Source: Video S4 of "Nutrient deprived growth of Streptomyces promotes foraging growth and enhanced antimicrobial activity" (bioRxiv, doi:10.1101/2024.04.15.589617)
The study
The authors grow the filamentous soil bacterium Streptomyces coelicolor on foraging agar medium (FAM), a minimal medium with agar as the only carbon source. There it forms thin, spreading, mostly submerged colonies, which they call "foraging". They compare these with colonies given richer nutrients.

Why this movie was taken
It is one of two nutrient-addition time-lapses. Tryptone, an amino acid source, is added to a colony already growing on FAM; the companion Video S3 uses glucose. One colony is seen in a single panel, by ordinary colour photography with an LED lamp (Raspberry Pi camera), in a dark room at 30 °C. There are no fluorescent markers; colours are those of colony, agar and lighting. The strain is not stated for this movie. Images were recorded hourly; the printed clock runs from 0 d to 13 d. A hand-drawn ruler on the dish is marked "(cm)". The paper does not identify the rectangular outline beside the colony at 0 d or say how tryptone was applied.

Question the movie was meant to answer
Does the colony's growth or appearance change after tryptone is added, and if so how, where and when?

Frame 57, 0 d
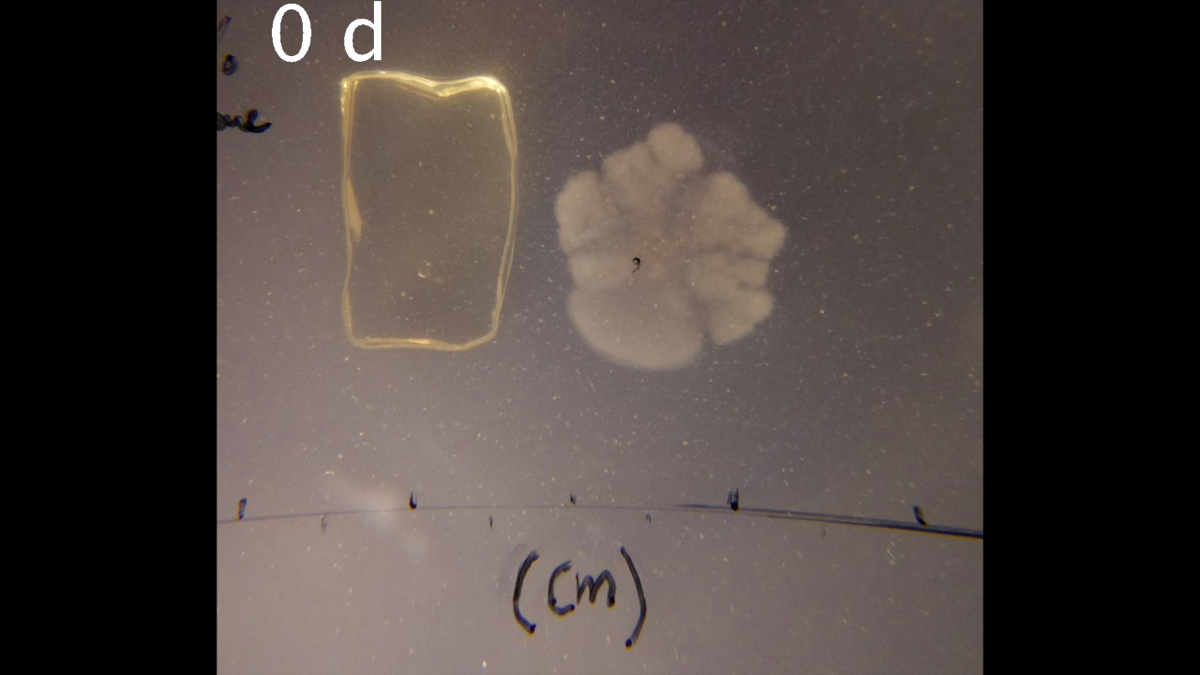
The colony is a mycelium of *Streptomyces coelicolor*, a network of branching hyphae that, in work on this genus, extend at their tips and branch behind them. On FAM its only carbon source is agar. The species is known to secrete β-agarases that cut this polymer into short sugars the hyphae can import [PMC10624881], so growth probably depends on slow digestion of the gel itself. The experiment asks what the mycelium does when tryptone adds amino acids and peptides, which supply both carbon and nitrogen.

At 0 d the colony is already established, about 1.4–1.5 cm across by the hand-drawn ruler, and in the foraging form: a thin, translucent, pale sheet with no obvious white aerial mycelium or strong pigment. Its front has advanced unevenly, leaving rounded lobes separated by narrow clefts. Neighbouring sectors may be slowing each other by depleting shared nutrients, or a few lineages may have outgrown the rest. A faint pinkish centre could be a little prodiginine pigment in the oldest mycelium, though the lighting makes this uncertain.

The rectangle roughly 3 mm from the nearest lobes is probably an agar slab carrying the tryptone: a cropped handwritten label ending in "one" lies beside it, and in the companion glucose movie a similar block sits beside the word "glucose". If so, diffusion should reach that flank first, making the far side a useful internal comparison. No response can be judged yet.

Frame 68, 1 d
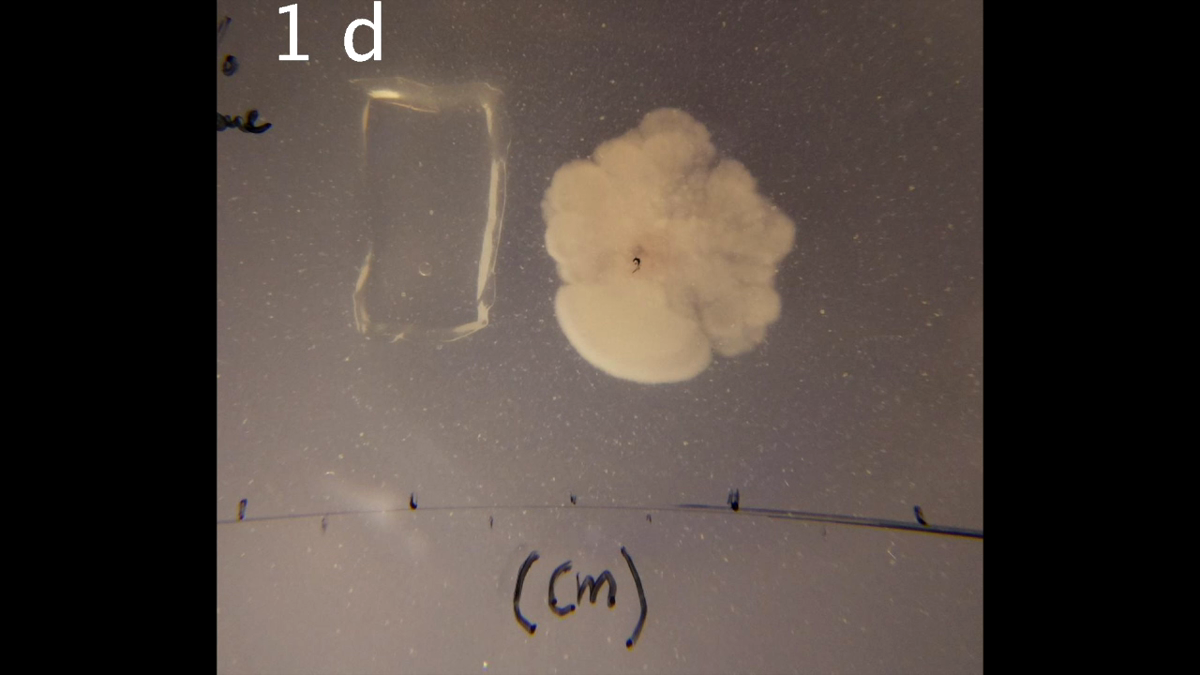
The mycelium is thickening much more than it is spreading, as expected if it has begun feeding on tryptone. The translucent sheet turns dense and cream-coloured while the agar around it changes little. The facing flank, including the near edge of the large smooth lobe, is halfway through this change at about 0.8 d. The far lobes and the far half of the smooth lobe follow at about 1.1–1.3 d, and the far lobes gain only about half as much density.

The front responds in the same order. In the first day it advances about 0.5–0.6 mm on the facing flank but only 0.25–0.35 mm on the far flank. The far side then speeds up, so the totals at the end of the interval are similar, about 0.8 and 0.7 mm. A delay of several hours across a colony of this width fits small peptides and amino acids diffusing from the rectangle, probably a slab given how its borders shrink and fade.

Imported amino acids probably let hyphae make protein and cell wall without waiting for agar digestion, so existing filaments branch and fill the clefts. The smooth lobe's particular density may reflect a different lineage or local hyphal density. The cream tone suggests substrate mycelium, with no clear white aerial layer, though early aerial hyphae cannot be excluded.

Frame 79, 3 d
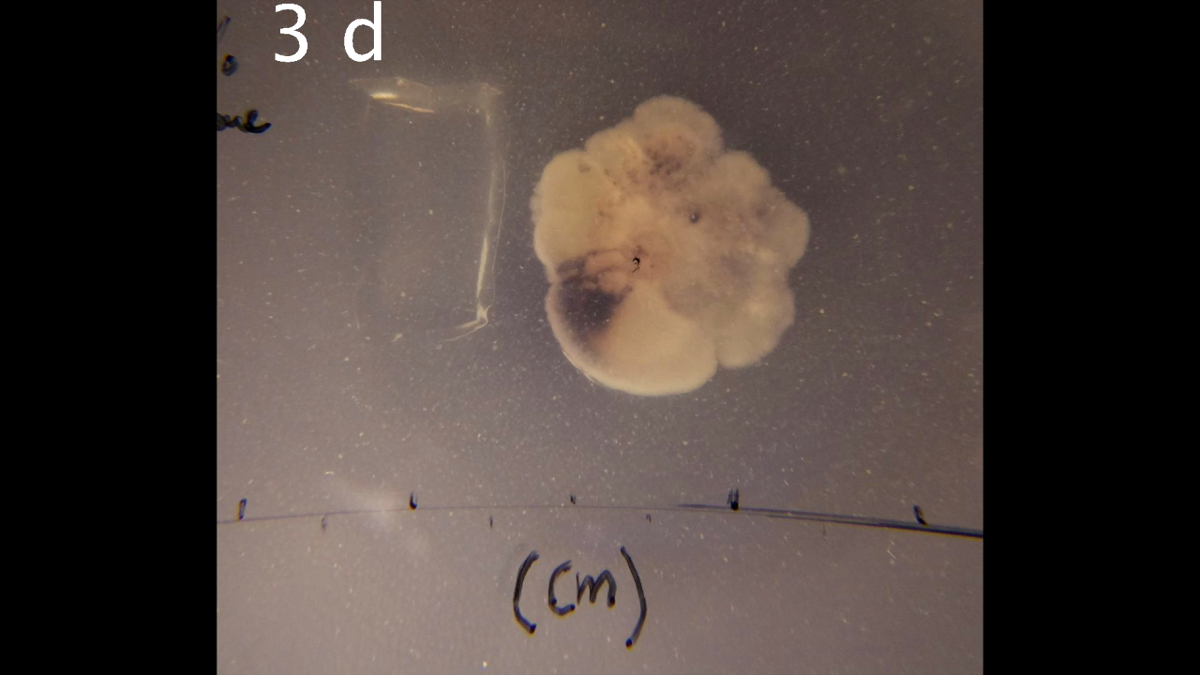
Parts of the mycelium are switching from growth alone to making antibiotic pigment. Faint dark threads first appear on day 2 near the colony centre and along the seam between the smooth lobe and its neighbour. A patch in the facing half of the smooth lobe then darkens to deep purple within about a day, and weaker reddish-purple specks appear in the lobe on the opposite side of the colony from it.

The pigment is probably actinorhodin, perhaps mixed with red prodiginines. In *S. coelicolor*, the amino-acid starvation signal ppGpp induces the actinorhodin genes [PMC2374992], so dense mycelium that has locally outrun its new supply could start producing. That would fit a start along the crowded seam and in older mycelium behind a paler, younger rim. There is no clear halo in the agar, so most pigment appears to stay with the hyphae.

Proximity to the rectangle is not enough, since the adjacent lobe facing it stays cream; local density or lineage probably matters too. The front keeps moving, and the far side is now the faster one: it gains 0.8–1.0 mm in about 1.75 d, against 0.5–0.7 mm along the facing and dark flanks. The boost to growth has probably reached the far tips later, while it is already fading near the source.

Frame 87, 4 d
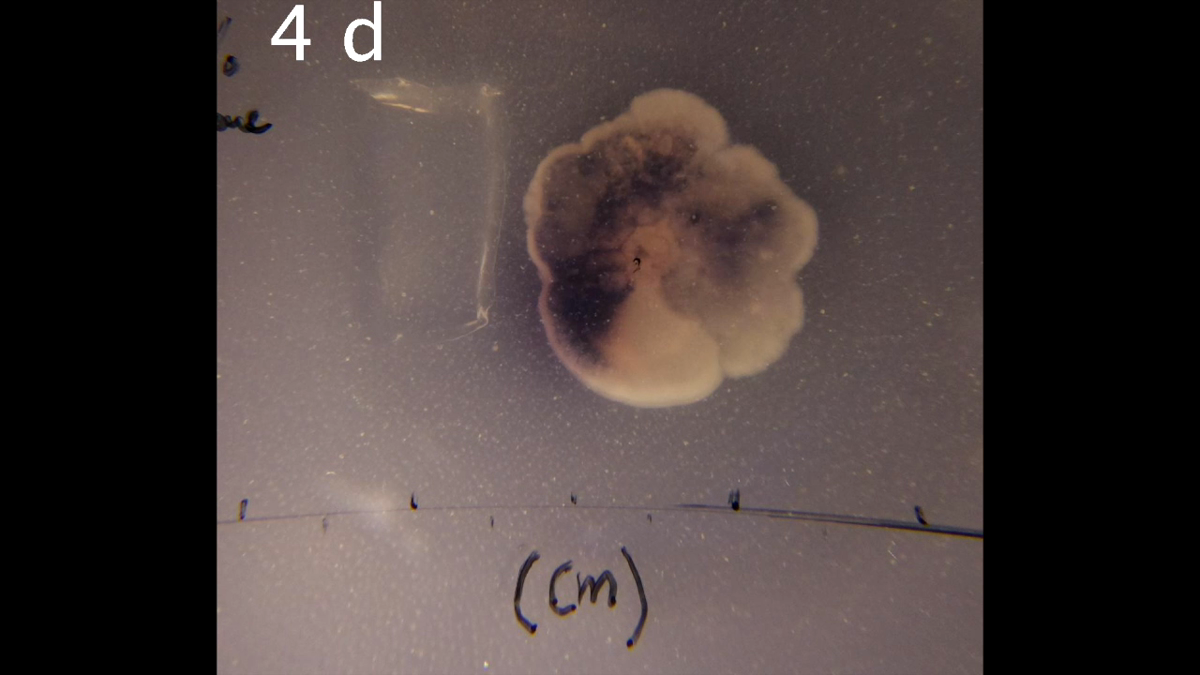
Antibiotic production is spreading through much of the mycelium while its edge keeps growing. The lobe facing the rectangle, cream and slightly yellow at 3 d, first turns grey-mottled and then fills with purple that joins the smooth lobe's patch. An arc around the centre darkens too, and so do the far lobes: those directly opposite the rectangle lose nearly half their brightness, starting from separate patches. The facing lobe was therefore delayed, not exempt.

Separate patches deepening in place suggest that hyphae switch on synthesis locally, probably of actinorhodin, perhaps as dense mycelium exhausts its amino acids. Age alone does not explain the pattern: the oldest, central mycelium stays orange-pink, possibly from prodiginines, and half of the smooth lobe remains cream. A purple haze now tints the agar for a millimetre or two beside the darkest flank, suggesting that some pigment is being exported.

The pale rim, presumably younger hyphae, advances about 0.4–0.7 mm on all sides in roughly 1.3 d, so pigment production has not stopped expansion.

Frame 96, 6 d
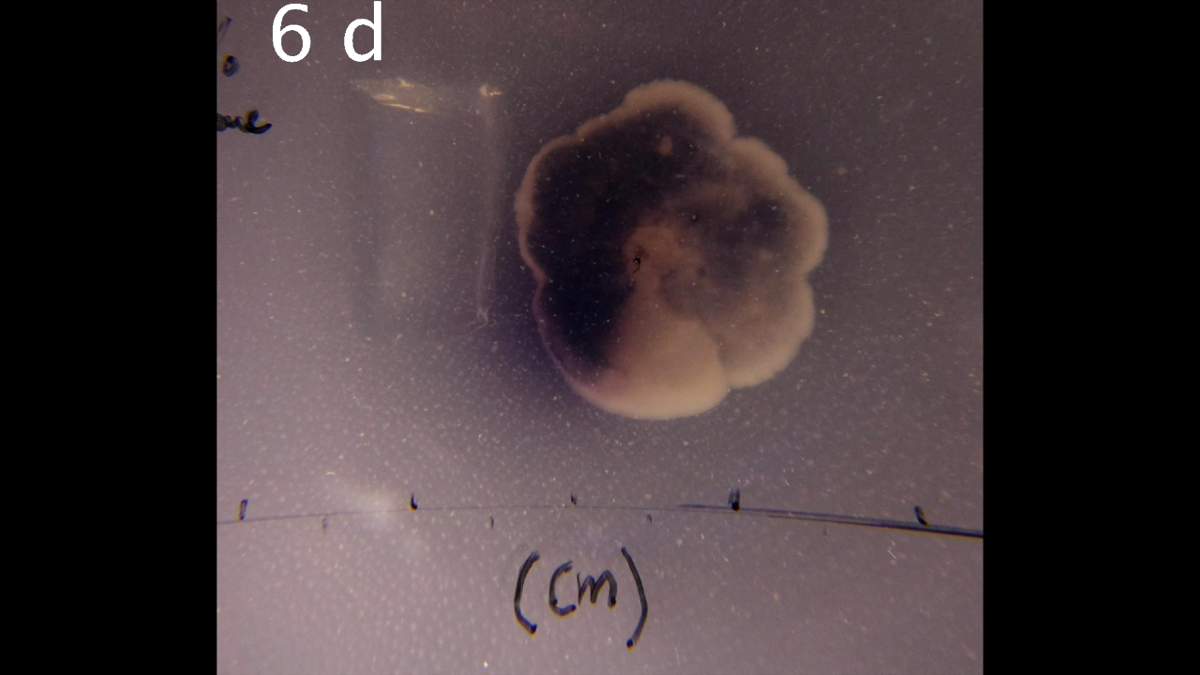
The mycelium is now exporting pigment as well as building it up. In the first half of the interval the remaining grey mottling in the facing lobe fills in, joining that lobe, the arc around the centre and the dark half of the smooth lobe into one nearly black crescent. A purple haze then strengthens in the agar, strongest within about 3–4 mm of the smooth lobe's dark flank, toward the near corner of the rectangle, and fading out beyond. This probably reflects a diffusible actinorhodin-type compound such as γ-actinorhodin, released by the hyphae. The haze is strongest beside the flank that pigmented earliest, suggesting that longer production matters.

The far lobes also darken, by about a quarter, although agar away from the colony keeps its brightness, so this is a real change in the mycelium. The smooth lobe's other half dims somewhat too but stays far paler than its pigmented neighbour, so exported pigment is not simply staining all the mycelium. A lineage difference or a local nutrient difference could explain this.

Rim hyphae still advance about 0.3–0.7 mm, least along the dark flank, with no clear white aerial layer, so growth continues outside the producing zone.

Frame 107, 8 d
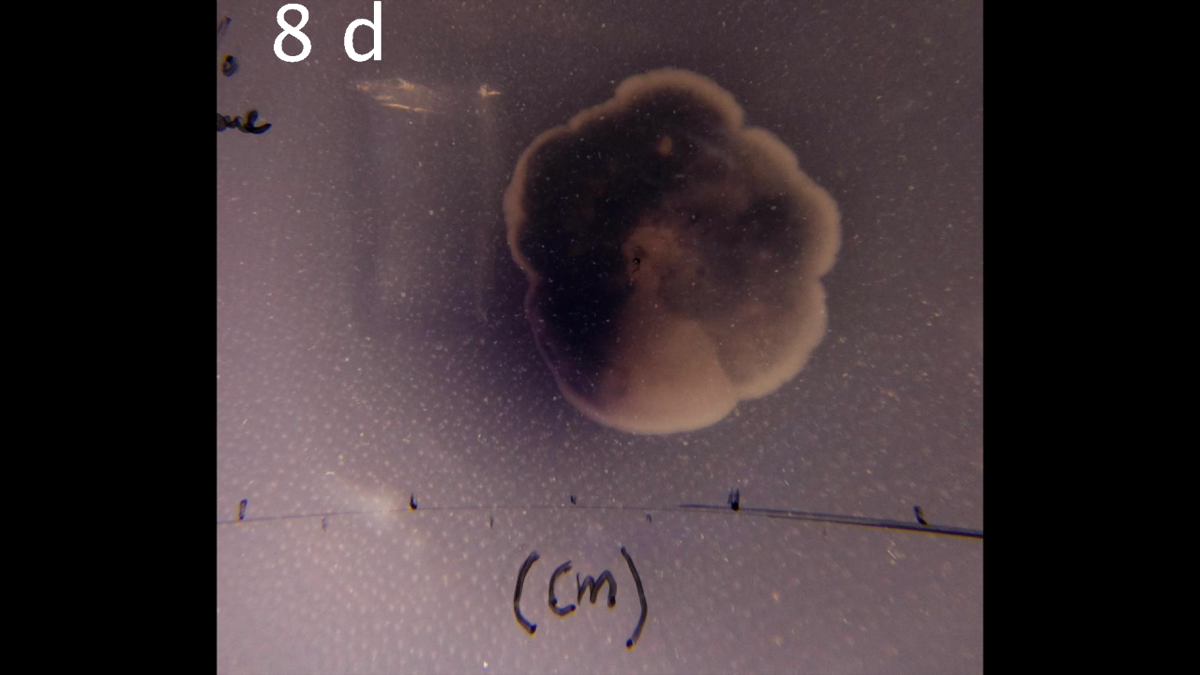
The colony combines steady outward growth with continued pigment build-up in its slower sectors. The dark crescent, the orange-pink centre and the pale half of the smooth lobe keep their places, but the far lobes lose a further fifth or so of their brightness while distant agar stays constant. Hyphae there are therefore probably still accumulating pigment, later than on the facing side. The pale half of the smooth lobe dims by a similar amount, perhaps from weak production of its own or from exported pigment beneath it. It remains much paler than its neighbour, which favours a stable local or lineage difference over a short delay.

Rim hyphae advance by about 0.7–0.9 mm on most sides in about 1.75 d, bringing the colony to roughly 2.0 by 2.2 cm. Pigment production has not slowed the colony as a whole. The thin, purple-tinged rim along the darkest flank gains only about 0.5 mm, perhaps because local nutrients are depleted or accumulated products restrain growth there.

The exported haze deepens beside that flank and spreads farther into the agar around the rectangle's near corner, consistent with diffusion from hyphae still secreting it. There is still no clear white aerial layer.

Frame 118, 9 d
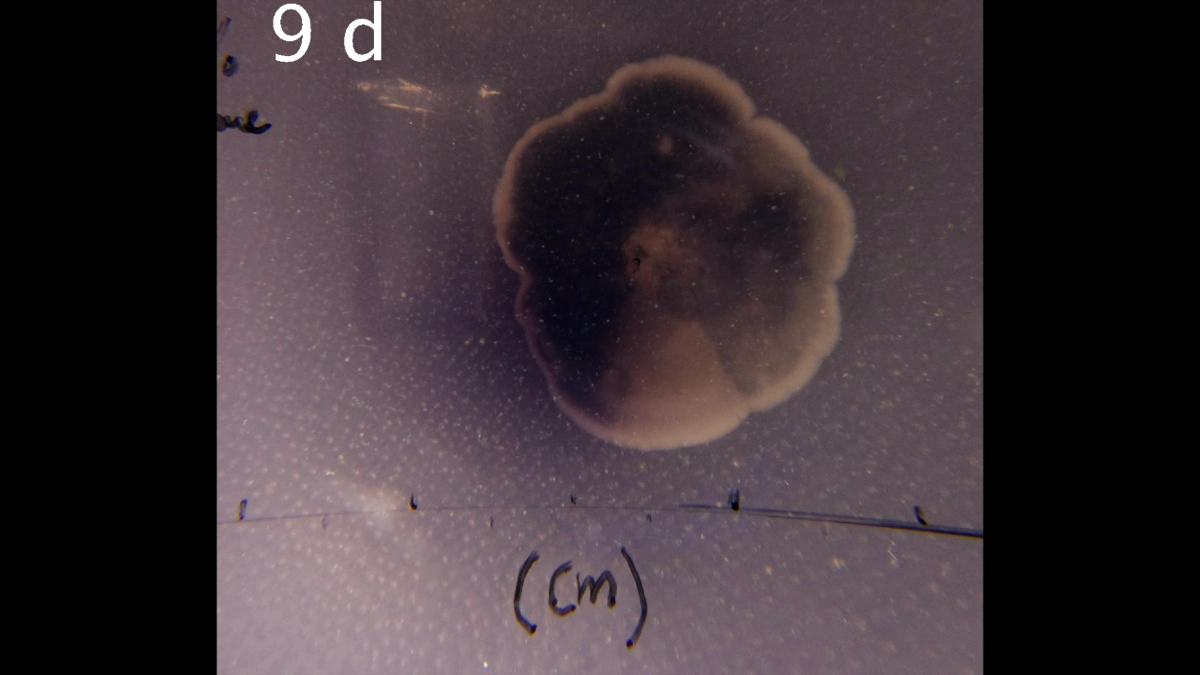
The mycelium keeps spreading while antibiotic production slowly catches up in its slower sectors. Rim hyphae advance about 0.7–0.9 mm on most sides in about 1.75 d, the same pace as over the previous interval, and the colony is now about 2.2 by 2.4 cm. The dark flank again gains least, about 0.5–0.6 mm. Growth this long after the addition suggests the tips still have usable food, either residual tryptone or sugars from agar digestion.

The lobes beside the pale half of the smooth lobe and the tissue around the orange-pink centre darken further while the nearby pale rim and the distant agar stay bright. The lobes directly opposite the rectangle change little more. Pigment is therefore probably still being made in the most delayed mycelium. On that far side the pale rim is starting to widen, to about 2 mm, because the edge advances faster than the dark zone follows it.

The pale sector of the smooth lobe persists, now shadowed along its dark border. Exported pigment also reaches farther beneath the rectangle. No distinct white aerial layer appears, so any shift to sporulation remains unseen.

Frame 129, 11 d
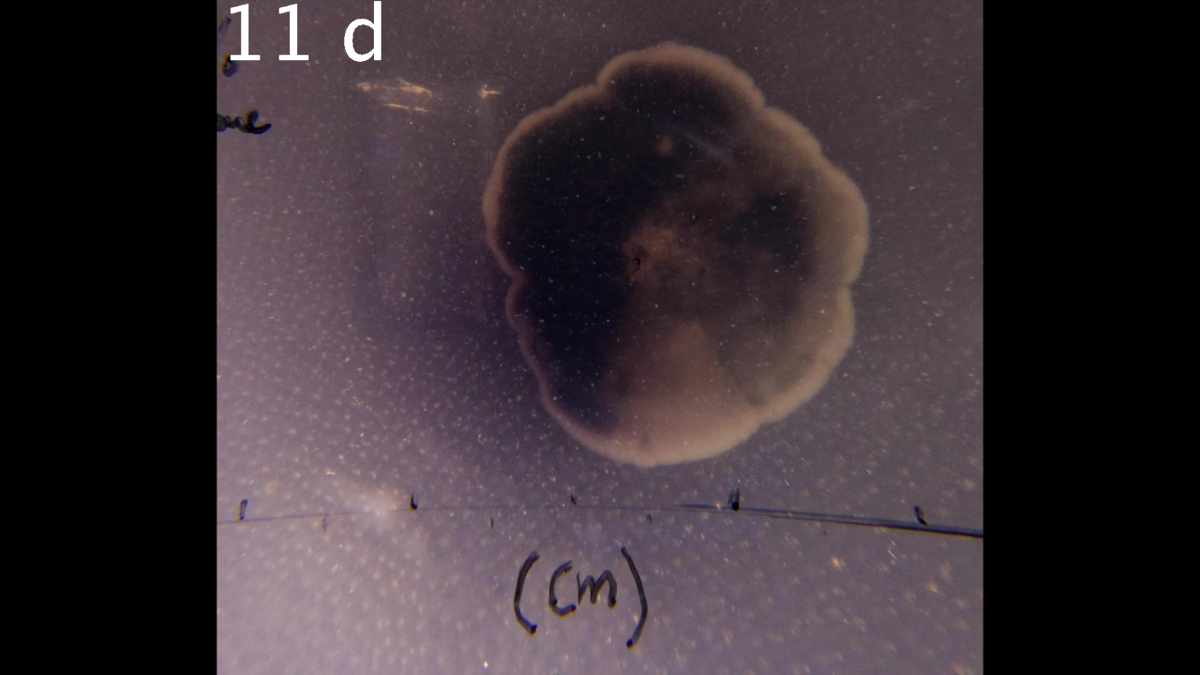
Tip growth continues while the mycelium behind the front mostly holds its pigment pattern. The colony is now about 2.3 by 2.6 cm. Rim hyphae advance about 0.6–0.9 mm in about 1.75 d, most beyond the pale sector and least along the facing and darkest flanks. The facing lobe's rim has reached the line of the rectangle's faded near border, with no visible spurt of growth there, so the slab itself no longer seems to be a richer place to grow.

On the far side the pale rim widens to about 2.5 mm because the edge moves outward faster than the dark zone follows, whereas on the facing flank the two move together about 1 mm apart. This fits a delay between hyphae forming and making antibiotic that differs from side to side, perhaps set by local nutrients or crowding. The far lobes darken only slightly.

The pale sector keeps expanding, though from about 10 d a small dark fleck appears near its outer edge, perhaps new local pigment production. The sector's long-lasting difference still favours lineage, but cannot prove it. The exported purple haze looks broader and less sharply concentrated beside the flank, consistent with diffusion overtaking new secretion. No clear white aerial layer appears.

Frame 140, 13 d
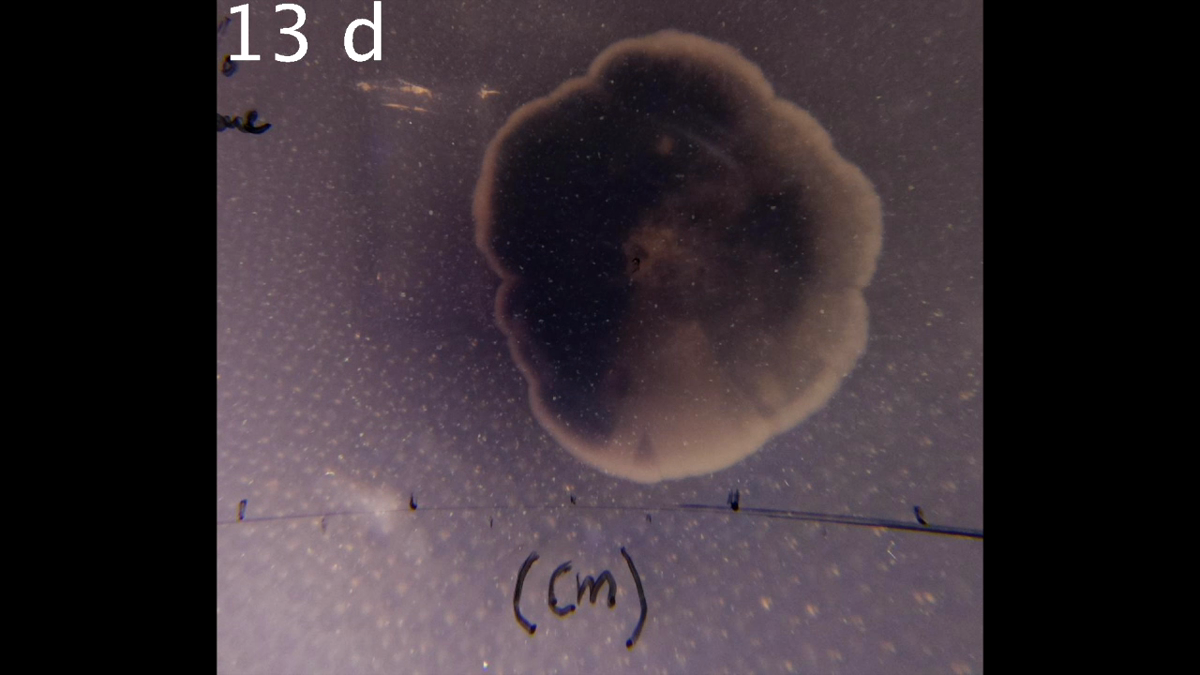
Tip growth carries the colony to about 2.5 by 2.7 cm. Rim hyphae advance roughly 0.6–0.9 mm, most at the pale sector, with no sign of slowing at the end of the movie. On the far side the dark zone now moves outward too, so directly opposite the rectangle the pale rim stays near 2.5 mm, still wider than the 1 mm rim on the facing flank. Antibiotic production thus follows growth everywhere, but farther behind it on the far side.

The pale sector's dark fleck has become a small wedge, about 2 mm long, with its point staying inward and its base widening outward with the front. That shape suggests a change inherited by descendants of a few tips. In *S. coelicolor*, large chromosome deletions are known to produce antibiotic-overproducing variants [PMC11923614], but locally sparse mycelium could also look darker. A small cream patch also becomes clearer beside the neighbouring seam, between darker streaks.

The agar haze has stopped deepening and eases slightly beyond the dark flank, fitting continued diffusion. Overall, this colony first thickened, then pigmented patchily from about day 2 and exported pigment, while spreading throughout at 0.3–0.5 mm per day once past the first days. An unfed FAM colony in a companion movie spreads about as fast, near 0.5 mm per day at a similar size, yet stays pale. That suggests tryptone changed density and pigment rather than lasting speed. No distinct white aerial layer ever appeared.

